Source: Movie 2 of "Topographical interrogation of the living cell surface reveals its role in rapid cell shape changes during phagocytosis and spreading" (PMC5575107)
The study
The authors bleach part of the plasma membrane of living human blood neutrophils and measure fluorescence over time at small sites set distances inside the bleached zone. They use this to ask how smooth or wrinkled the surface is in different cell states.

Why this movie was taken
It is a test of the method on a neutrophil subjected to extreme osmotic swelling, used as a comparison with the flattened tail of motile cells. Red is DiI (DiIC16(3)), a lipophilic dye loaded into the plasma membrane. Single-channel confocal view of part of one cell at 37 °C; imaging is with low-intensity 543 nm light and bleaching with a 488 nm pulse, given as 1 s in the methods. The paper says the whole region of swollen membrane shown was bleached, with measuring sites 1, 3.3 and 6.4 µm from the bleach edge. One panel; scale bar 2.5 µm. No clock is printed and the frame interval is not stated.

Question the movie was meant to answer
How does DiI fluorescence along the swollen cell's membrane change over time after bleaching, and does this depend on distance from the bleach edge?

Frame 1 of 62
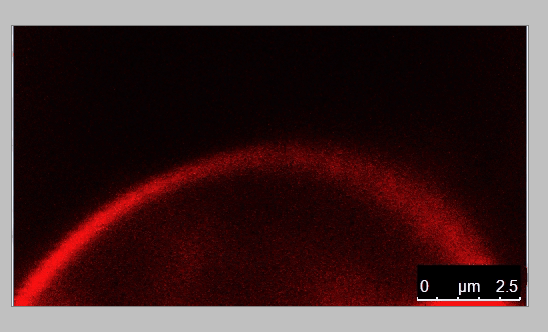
A human neutrophil normally carries far more plasma membrane than a smooth sphere of its volume needs. Known from other work, the excess is stored in wrinkles and microridges held by the actin cortex and linkers such as ezrin, and is drawn on when the cell spreads, engulfs a target or swells. Here, extreme osmotic swelling has drawn water into the cell, which should pull those folds out. DiI sits in the lipid bilayer and drifts sideways within it, so after bleaching, unbleached dye must travel along the membrane to refill the dark zone. Folds lengthen that path without lengthening the straight-line distance, so a wrinkled surface should refill more slowly than a flat one, and distant sites later than near ones.

At this moment the swollen membrane forms one smooth, rounded arc with no visible ridges, consistent with taut membrane, although microridges may be too small to resolve. DiI outlines the surface and the interior is only faintly labelled, so most dye is in the plasma membrane. The signal is strongest on one flank and weaker over the crown; the other flank is broader and more diffuse, probably because membrane there tilts through the optical section. This frame alone cannot show whether bleaching has happened yet.

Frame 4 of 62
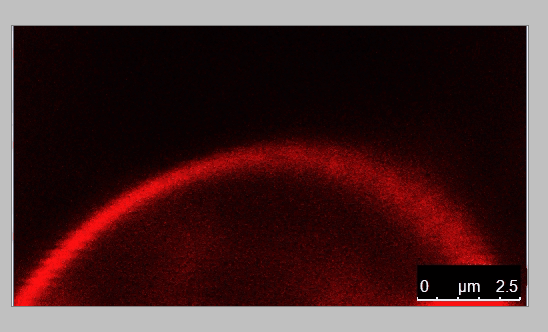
The swollen neutrophil's membrane is probably already refilling with DiI after a bleach. Unbleached dye diffuses in through the lipid bilayer and evens out along the surface. DiI signal rises step by step and by more than half over the crown, and the bright stretch on the sharp flank reaches further up toward it. The diffuse flank gains less, about a tenth low down and a fifth higher up, so dye may be arriving from both sides, with the crown, furthest from either supply, starting dimmest.

The arc keeps the same shape and place, which argues against a focus shift or further swelling. The interior glow rises by about a fifth, probably because out-of-focus membrane is refilling too, and the medium far from the cell stays dark, so a general rise in detection is unlikely. The lowest part of the sharp flank is close to the display ceiling, so any further gain there would be hidden. No ridges appear, so the membrane still looks taut at this resolution.

This suggests that the first frame was already post-bleach, and that its uneven signal was largely a dye gradient rather than only membrane tilt. Without a frame interval, these frames give no diffusion rate and cannot yet separate smooth from finely folded membrane.

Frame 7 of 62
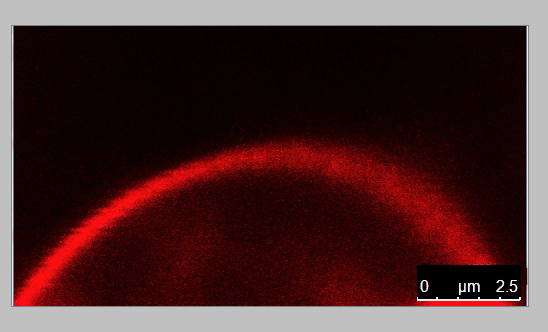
The swollen neutrophil's membrane is still gaining DiI, most of all at the crown. Signal there rises by about a fifth to a quarter between frames 4 and 7, against about a twentieth on the upper part of the diffuse flank, so the difference between crown and flanks keeps shrinking. This is the levelling expected when dye wanders along the bilayer from richer to poorer membrane, and it strengthens the reading of a recovery already under way.

The arc keeps its curvature and position, so the cell is not measurably swelling or shrinking, and a focus or tilt change is an unlikely cause of so steady a rise. No folds or ridges appear at this resolution. The membrane is labelled along its whole visible length, with no dark zone or moving boundary, as would be expected late in a recovery when the bleach edge has blurred. The lower sharp flank looks constant, but it is at the display ceiling and so cannot report further gain.

The crown still lags, consistent with the longest path from either supply, although membrane tilt could account for part of that. No bleach has been seen yet, so the starting point of this recovery is unknown.

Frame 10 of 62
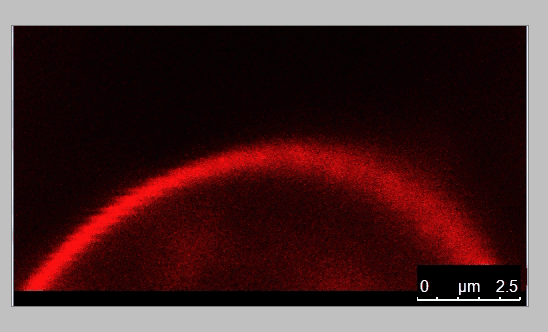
The swollen neutrophil's membrane continues to refill with DiI, and its crown is catching up with its flanks. Signal over the crown rises by a further fifth or so between frames 7 and 10, while the upper diffuse flank gains only about a twentieth. The crown now reaches roughly four-fifths of the signal low on the sharp flank, although that flank is at the display ceiling and may be brighter than it looks. Diffusion along the bilayer predicts this pattern, in which poorly supplied membrane gains longest. Membrane tilt alone would leave the ratio unchanged. No plateau is established.

The cell keeps its curvature, so swelling and membrane tension are probably balanced for now. Fine raggedness along the sharp flank comes and goes between frames, so it is not evidence of ridges re-forming. The imaging light bleaches too little dye to offset the inflow.

The black band across the cell's base is an unfinished scan, not lost dye. The recording most simply stopped here, as the study's companion movie also ends on a cropped scan, which would make this the last view of a recovery.

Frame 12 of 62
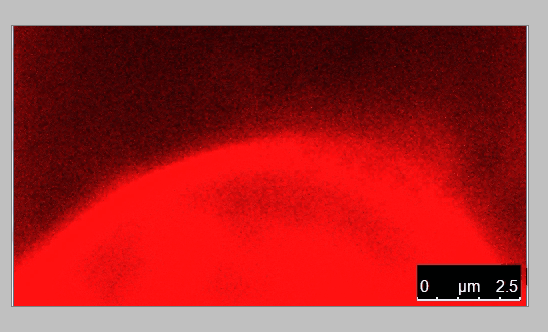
The neutrophil's DiI is now almost certainly being bleached. Strong 488 nm light drives the dye through repeated excitation, so it fluoresces intensely while a growing share of molecules is destroyed photochemically. Signal jumps at once in the membrane, the interior and even the medium, far too abruptly and widely for dye moving through lipid. The glow inside probably comes from out-of-focus membrane and some internalised dye, with a dimmer zone still visible beneath the crown. The apparent thickening of the membrane is detector saturation, not swelling, since the arc keeps its overall curvature.

The flash covers all the visible membrane, so replacement dye must come from membrane beyond this view or outside the optical section. Some exchange probably begins during the pulse itself, blurring the bleach edge. The loss of dye is not yet visible.

Frames 1 to 10 showed a membrane still gaining DiI, so they are not a steady pre-bleach baseline. Because the scan at frame 10 was left unfinished, the recording probably ended there, and this pulse may be the start of the sequence played again rather than a second bleach of a recovering cell.

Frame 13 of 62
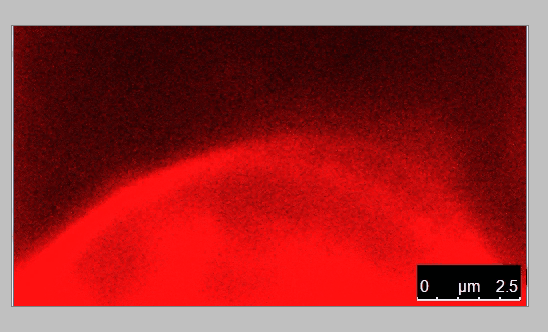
The neutrophil's membrane is now visibly losing fluorescent DiI while the strong light is still on. Signal drops by at least a fifth over the crown and upper diffuse flank, and saturation hides part of the loss. The surrounding medium still glows strongly but fades too, by about an eighth. Part of that glow is probably out-of-focus light from the cell, which would fall as dye is destroyed. Slightly weaker illumination could contribute, but the larger fall at the membrane points to dye destruction.

The sharp flank remains saturated, so it may be losing dye just as fast without showing it. The crown and diffuse flank were dimmer beforehand and would fall below detector saturation first. This unevenness therefore says nothing yet about distance from the bleach edge or dye supply from neighbouring membrane.

Inside the cell, the dim zone beneath the crown widens and patches deeper in become clearer, perhaps dye-poor cytoplasm or nuclear lobes, as overlying glow fades. The membrane band narrows because it is less saturated; the arc's unchanged curvature argues against shrinkage. Recovery cannot be judged until low-intensity imaging resumes.

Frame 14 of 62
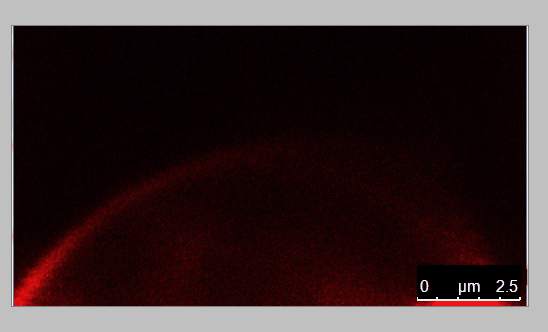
The neutrophil's membrane now enters its recovery phase, with much of its DiI destroyed and unbleached dye free to diffuse in along the lipid bilayer. The glow in the medium disappears together with the flare in the cell, so most of this sudden drop is the strong light being switched off. What remains is the dye that survived, plus any that has already arrived. Compared with frame 10, the crown keeps only about a seventh of its signal, whereas membrane a micrometre up the visible sharp flank keeps at most about two-fifths.

DiI is brightest at the lowest visible part of the sharp flank, fades steadily toward an almost dark crown, and rises modestly again low on the diffuse flank. Supply from both ends would produce this, and lipid dyes in other cells typically move about a micrometre in a second, so some entry during the pulse is plausible. Membrane tilt alone cannot explain it, because the crown had about four-fifths of the lower sharp flank's signal at frame 10 and has under a third now. Weaker bleaching toward the ends remains possible, so this frame alone does not prove diffusion.

The arc survives as a smooth curve, with no sign of rupture or collapse. Signal that advances from the flanks and reaches the crown later would support lateral refilling.

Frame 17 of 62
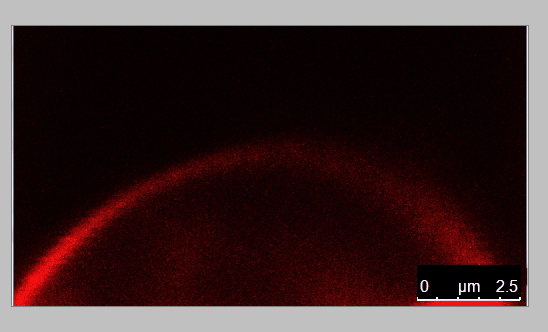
The neutrophil's bleached membrane is now refilling with DiI, most likely because intact dye molecules wander along the bilayer from unbleached membrane at both ends of the arc. The bright stretch on the sharp flank lengthens frame by frame toward the crown, the diffuse flank strengthens upward from its base, and the crown, almost dark at frame 14, becomes a faint continuous line last. Measured up the sharp flank from its lowest visible point, membrane at 1 µm has regained about three-fifths of the way back to its frame 10 signal, at 3.3 µm under a fifth, and at 6.4 µm about an eighth. This ordered spread supports the lateral supply I could not prove from frame 14 alone.

The glow inside the cell rises by only about a fifth while the lower sharp flank doubles, which argues against a detection change or a dye supply from the interior. No bright spots appear at the surface to suggest vesicle fusion, and the arc holds its position, so a focus shift is unlikely. Some dye recovering from a reversible dark state could contribute, but would brighten the membrane without spreading from the ends.

The lowest visible point may not be the true bleach edge, so these distances are approximate. Smoothness cannot be inferred without the frame interval.

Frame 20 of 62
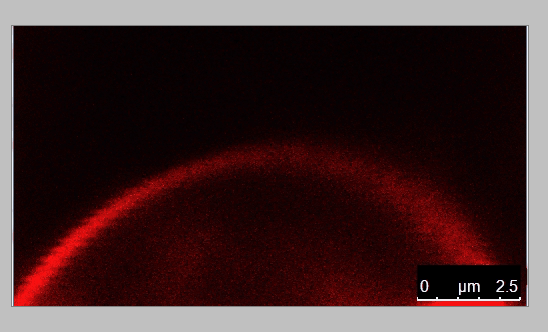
The neutrophil's membrane keeps refilling with DiI, and the steepest part of the dye gradient is moving up the sharp flank toward the crown. The lowest stretch of that flank has nearly levelled, although it now reaches the display ceiling, while signal about 3 µm further up rises by more than half. The diffuse flank strengthens upward from its base, and the crown rises by about half into a continuous band. Diffusion has no direction for any one molecule. The net inflow arises because more intact dye lies outside the bleached zone, while bleached molecules wander out unseen, so no membrane need flow toward the crown.

The interior glow rises more slowly, by about a fifth, probably because membrane above and below the section is refilling too. The crown still lags, as expected if it lies furthest from both supplies, because diffusion time grows roughly with distance squared. Its signal is only about a third of the lower sharp flank's, far below the four-fifths at frame 10, so most of the remaining lag is missing dye rather than membrane tilt.

The serrations along the sharp flank vary between frames and look like scan jitter or slight cell movement, not returning ridges.

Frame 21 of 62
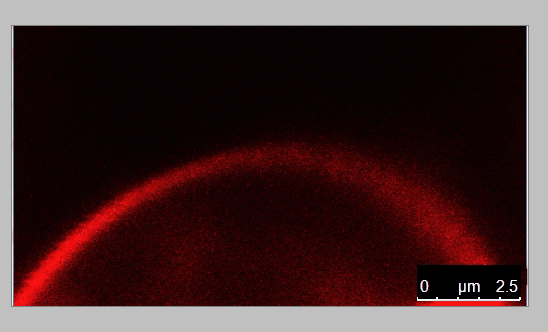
The neutrophil's membrane is still refilling with DiI without visible slowing, and the crown shares fully in the gain over this single frame. Signal rises by about a fifth at the crown and by about a sixth both 3 µm up the sharp flank and on the diffuse flank. One step is noisy, but all parts rise together, and the total gain matches the average per new image since the bleach. The lowest sharp flank gains little only because it is near the display ceiling. The crown gaining while the ends level off is what lateral diffusion predicts, since dye reaches the middle late and the gradient feeding it is still steep. A slowing would be expected only once that gradient flattens.

The serrations on the sharp flank have gone, leaving a smooth edge along the same arc. Microridges would be unlikely to vanish along the whole flank within one frame without any change in cell shape, so this supports scan jitter or slight movement. The membrane still looks taut, though folds below optical resolution remain possible.

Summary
A resting neutrophil stores surplus plasma membrane in folds, and extreme osmotic swelling should draw these out. Here the swollen membrane forms a smooth, intact arc throughout. DiI moves sideways in the bilayer, so after bleaching its return reports lateral diffusion along the surface. No times are available, only frame numbers. The 62 frames are a loop of 18 different pictures, with some repeated: frame 22 is identical to frame 1, and the bleach flash returns at frames 33 and 55. Playback opens partway through the recovery, so the biological order is frames 12–21, then 1–10. At frames 12–13 the strong light made the whole field flare while it destroyed dye. At frame 14 the crown was nearly dark, with DiI remaining toward both ends. Signal then spread up both flanks, reached the crown as a faint continuous band by frame 17, kept rising through frame 21 without visible slowing, and continued through frames 1–10 until the crown held about four-fifths of the lower sharp flank's displayed signal. The unfinished scan at frame 10 probably ends the recording. No steady pre-bleach baseline is shown, and a full plateau is not established.

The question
Largely answered in order, though not in time. DiI falls along the membrane at the bleach, then recovers progressively, and later with distance. Taking the lowest visible point of the sharp flank as the edge, membrane at 1, 3.3 and 6.4 µm is halfway from its frame 14 to its frame 10 signal after about 2, 6 and 8 new images. The diffuse flank also refills from its base, so the crown is fed from both ends. The arc stays in place, and the interior rises far less in proportion than the crown, which argues against a focus shift or detection change. Limits remain: the true bleach edge is not visible, the lower sharp flank reaches the display ceiling, so the nearest site's halfway point comes too early, and dye may also enter from above and below the section. A known frame interval and an unsaturated pre-bleach image are needed. Smoothness cannot be judged by eye.

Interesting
1. The rise at intermediate sites from frame 14 round to frame 10 is roughly what simple diffusion along the arc predicts with one diffusion coefficient, about 1.5–2 µm² per image step. That would fit a surface with no strong local barriers or folded patches. Confidence is low, because saturation and supply from outside the section were ignored. The frame interval, and the same measurement on an unswollen cell, would turn this into a test of folding.

2. The arc's curvature suggests a cell roughly 13 µm across, but the sharp flank alone gives about 16 µm and the diffuse side about 12 µm, so it is not a simple sphere. Neutrophils are estimated to hold about 85–100% surplus membrane (PMC6471475), enough to turn a sphere of 8.5 µm into one of about 12 µm. The folds could be nearly exhausted, or this may be a flattened cell or local bulge. Confidence is low. Three-dimensional imaging during swelling, with an ezrin or actin marker, would test it.

3. Faint interior signal falls to a little under half of its frame 10 level, against about a seventh at the crown, then slowly climbs again. The climb suggests out-of-focus surface membrane refilling, while the smaller loss could mean internalised dye that partly escaped bleaching. Confidence is low. Z-stacks with granule and nuclear markers could distinguish these.

